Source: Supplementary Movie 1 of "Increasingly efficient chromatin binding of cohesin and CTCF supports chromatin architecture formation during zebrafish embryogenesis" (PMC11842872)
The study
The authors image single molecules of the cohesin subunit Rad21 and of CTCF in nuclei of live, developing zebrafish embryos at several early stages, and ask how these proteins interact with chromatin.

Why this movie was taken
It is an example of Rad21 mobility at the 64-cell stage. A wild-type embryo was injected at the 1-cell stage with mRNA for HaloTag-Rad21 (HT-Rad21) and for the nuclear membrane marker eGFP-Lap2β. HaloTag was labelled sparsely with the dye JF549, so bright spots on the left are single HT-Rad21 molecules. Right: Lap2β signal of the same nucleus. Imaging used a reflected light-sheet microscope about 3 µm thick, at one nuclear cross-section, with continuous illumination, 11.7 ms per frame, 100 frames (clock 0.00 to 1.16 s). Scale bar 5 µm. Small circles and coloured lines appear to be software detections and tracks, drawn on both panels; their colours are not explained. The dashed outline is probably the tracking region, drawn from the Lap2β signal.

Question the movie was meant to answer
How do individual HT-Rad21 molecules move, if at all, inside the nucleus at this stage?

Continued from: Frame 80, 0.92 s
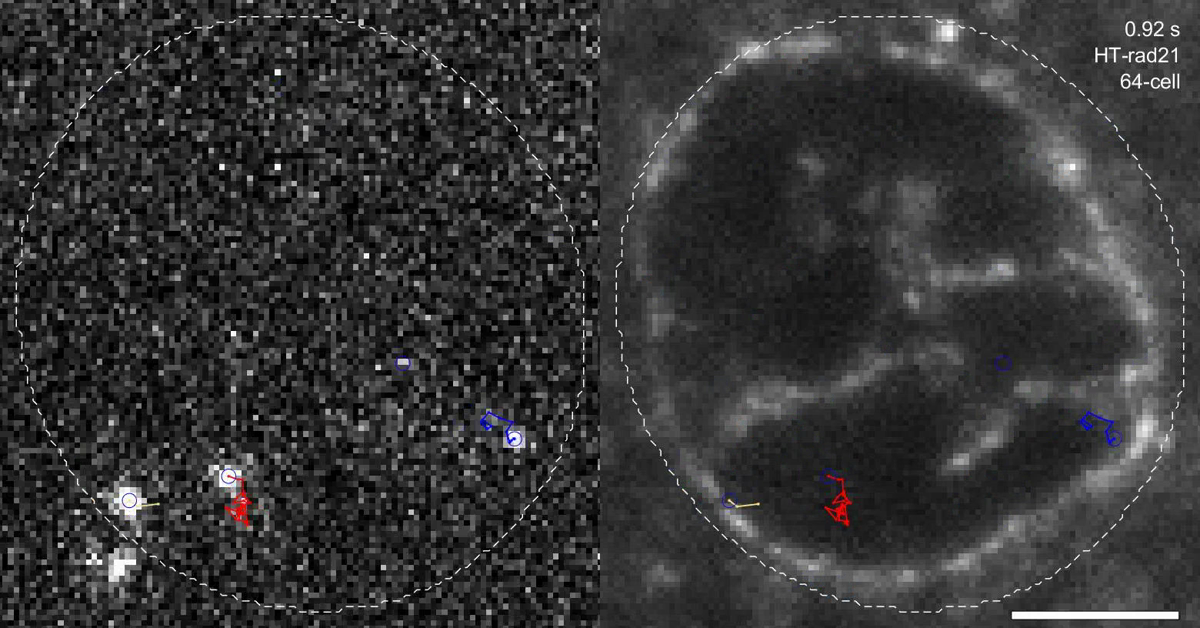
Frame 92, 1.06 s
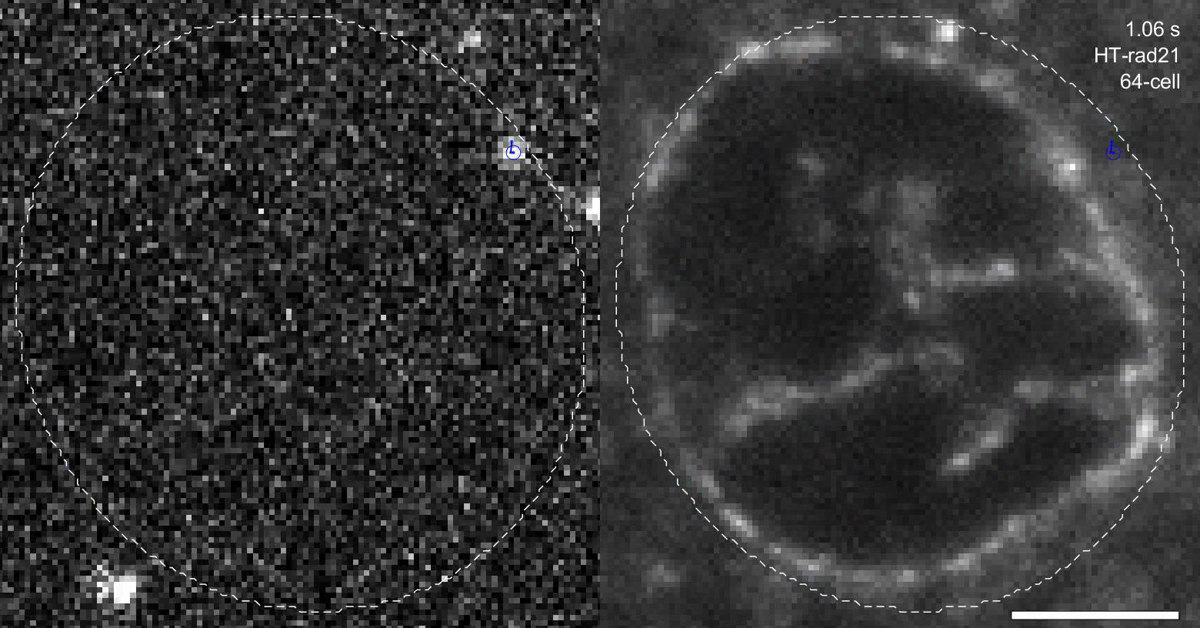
HT-Rad21 has no clear signal left inside the nucleus by 1.06 s, because its most stable molecule goes too. High in the upper-left chamber, the dim bound-like molecule holds its site until about 1.04 s, then falls to background within an exposure or two, as expected for one dye. That is about 1.0 s at a site drifting only some 0.3 µm; bleaching, defocus or unbinding could end it, so the dwell is a lower limit. The wider emptying probably reflects bleaching and exit from the section, rather than nuclear export.

The lower-chamber molecule never returns to its former patch. It moves about 0.8 µm between 0.95 and 0.97 s, covers roughly another 1 µm by 1.02 s, then slows near the central partition, dims and is lost. Slowing over two or three exposures cannot show recapture. The molecule at the lower-left rim turns about 0.8 µm inward before vanishing, giving no support for export. The lower-right one stays within about 0.5 µm and is lost by 0.99 s.

The remaining bright molecules lie outside the Lap2β rim. One beyond the lower-left outline persists throughout, often in small steps, so slow motion alone does not require chromatin. The tracked one at the upper right lies about 1.4 µm outside the rim, probably in cytoplasm, although inside the dashed outline.

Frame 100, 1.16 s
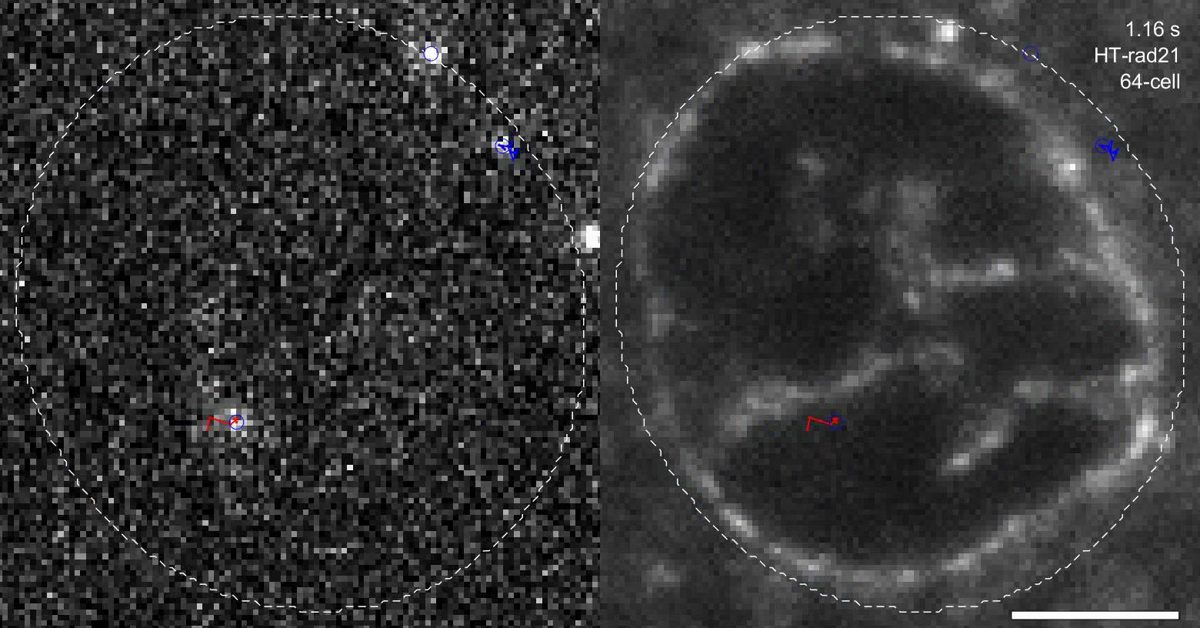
HT-Rad21 is still present in the nucleus: one molecule appears in the lower-left chamber, just below the central Lap2β partition. It is seen from 1.09 s, within about 0.2 µm of where the lower-chamber molecule was lost some 0.04 s earlier, so it is probably the same molecule back from a dark state or from out of focus, with a newcomer less likely. It travels about 0.7 µm in steps of 0.3-0.4 µm by 1.12 s, then stays within roughly 0.3 µm until 1.16 s, broadening at the end. Slow diffusion followed by a brief chromatin contact fits, but so does a chance pause. The empty moment at 1.06 s did not mean depletion.

Outside the Lap2β rim, the upper-right molecule remains within about 0.6 µm, and another drifts about 1.3 µm, ending at the dashed outline. Probable cytoplasmic Rad21 can therefore look confined and enter the tracked region.

Overall, most nuclear HT-Rad21 here wanders or pauses briefly. Only one molecule looks convincingly bound, a dim one that held its site for about 1 s, and bleaching and the short clip hide any longer residence. Whether it is loop-extruding or cohesive cohesin cannot be read from its motion.

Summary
Maternally supplied cleavage-stage nuclei cycle rapidly, probably leaving cohesin little time to load; in mouse stem cells cohesin takes about 33 min to find a site and stays about 22 min (PMC5446243). In this 64-cell nucleus, already enclosed by Lap2β-marked membrane and still internally partitioned, sparse HT-Rad21 shows a mixture of mobilities. Most molecules wander by a few tenths of a micrometre per exposure, reverse direction and pause for tens of milliseconds. One slows near the short right-hand partition, strays by 0.33 s, comes back close to the same place by 0.41 s and is lost after 0.63 s. A 2 µm streak at 0.50 s fits faster diffusion. One dim molecule high in the upper-left chamber is different: it holds its site from 0.01 to about 1.04 s, drifting only some 0.3 µm, then vanishes abruptly. Nuclear signals thin out and are absent at 1.06 s, probably through bleaching and exit from the section, but one molecule is seen again from 1.09 s. Loop extrusion and cohesion cannot be read from these tracks.

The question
Largely answered for this nucleus. HT-Rad21 clearly moves: most nuclear molecules are mobile, many slowly and with temporary confinement, while very few stay still. The wandering tracks at 0.15, 0.36 and 0.60 s show this, as does the jump toward the left rim at 0.42-0.44 s; the steady dim molecule shows the other extreme. Bright nuclear molecules shift by a median of about 0.5 µm over four exposures here, against about 0.14 µm in the paper's shield-stage example, where most visible HT-Rad21 stays put. These are single nuclei, but the same measure does detect stillness when it is common. Neighbours move independently, which excludes whole-nucleus drift. Chromatin binding is inferred from stillness. Residence times remain unknown because bleaching, blinking and a 1.16 s clip cut tracks short. Fast molecules blur and are under-detected, and some tracked signals are probably cytoplasmic, so bound fractions cannot be estimated from this nucleus.

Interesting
1. The molecule near the short partition keeps to a patch about 1.5 µm wide for roughly 0.5 s despite frequent steps of 0.2-0.5 µm. Its mean squared displacement levels off near 0.7 µm² by 0.28 s, whereas the wanderer in the lower-left chamber reaches about 3.9 µm². The patch lies between two Lap2β partitions, so membrane crowding or repeated chromatin contacts could retain it. Confidence is moderate for confinement, low for cause. Compare free HaloTag-NLS and non-binding Rad21 in partitioned and smooth nuclei, with simultaneous Lap2β imaging, since the membrane picture here is static.

2. The one bound-like molecule is only about a third as bright as the mobile ones, so the marked track breaks into pieces that look like separate short episodes although its signal is continuous. Its abrupt end fits a single dye, and its dimness may mean it lies at the edge of the section. Confidence is high that the site stays occupied for about 1 s, moderate that one chromatin-bound Rad21 explains it. Longer time-lapse imaging with dark intervals, and HaloTag-H2B as an immobile reference, would test this.

3. Bright, slow signals persist outside the Lap2β rim, as at 0.60 and 1.16 s. Rad21 might associate with cytoplasmic structures or aggregates, or they might be dye particles. Confidence is high for location, low for identity. Test with dye-only embryos, HaloTag alone and endogenously tagged Rad21.

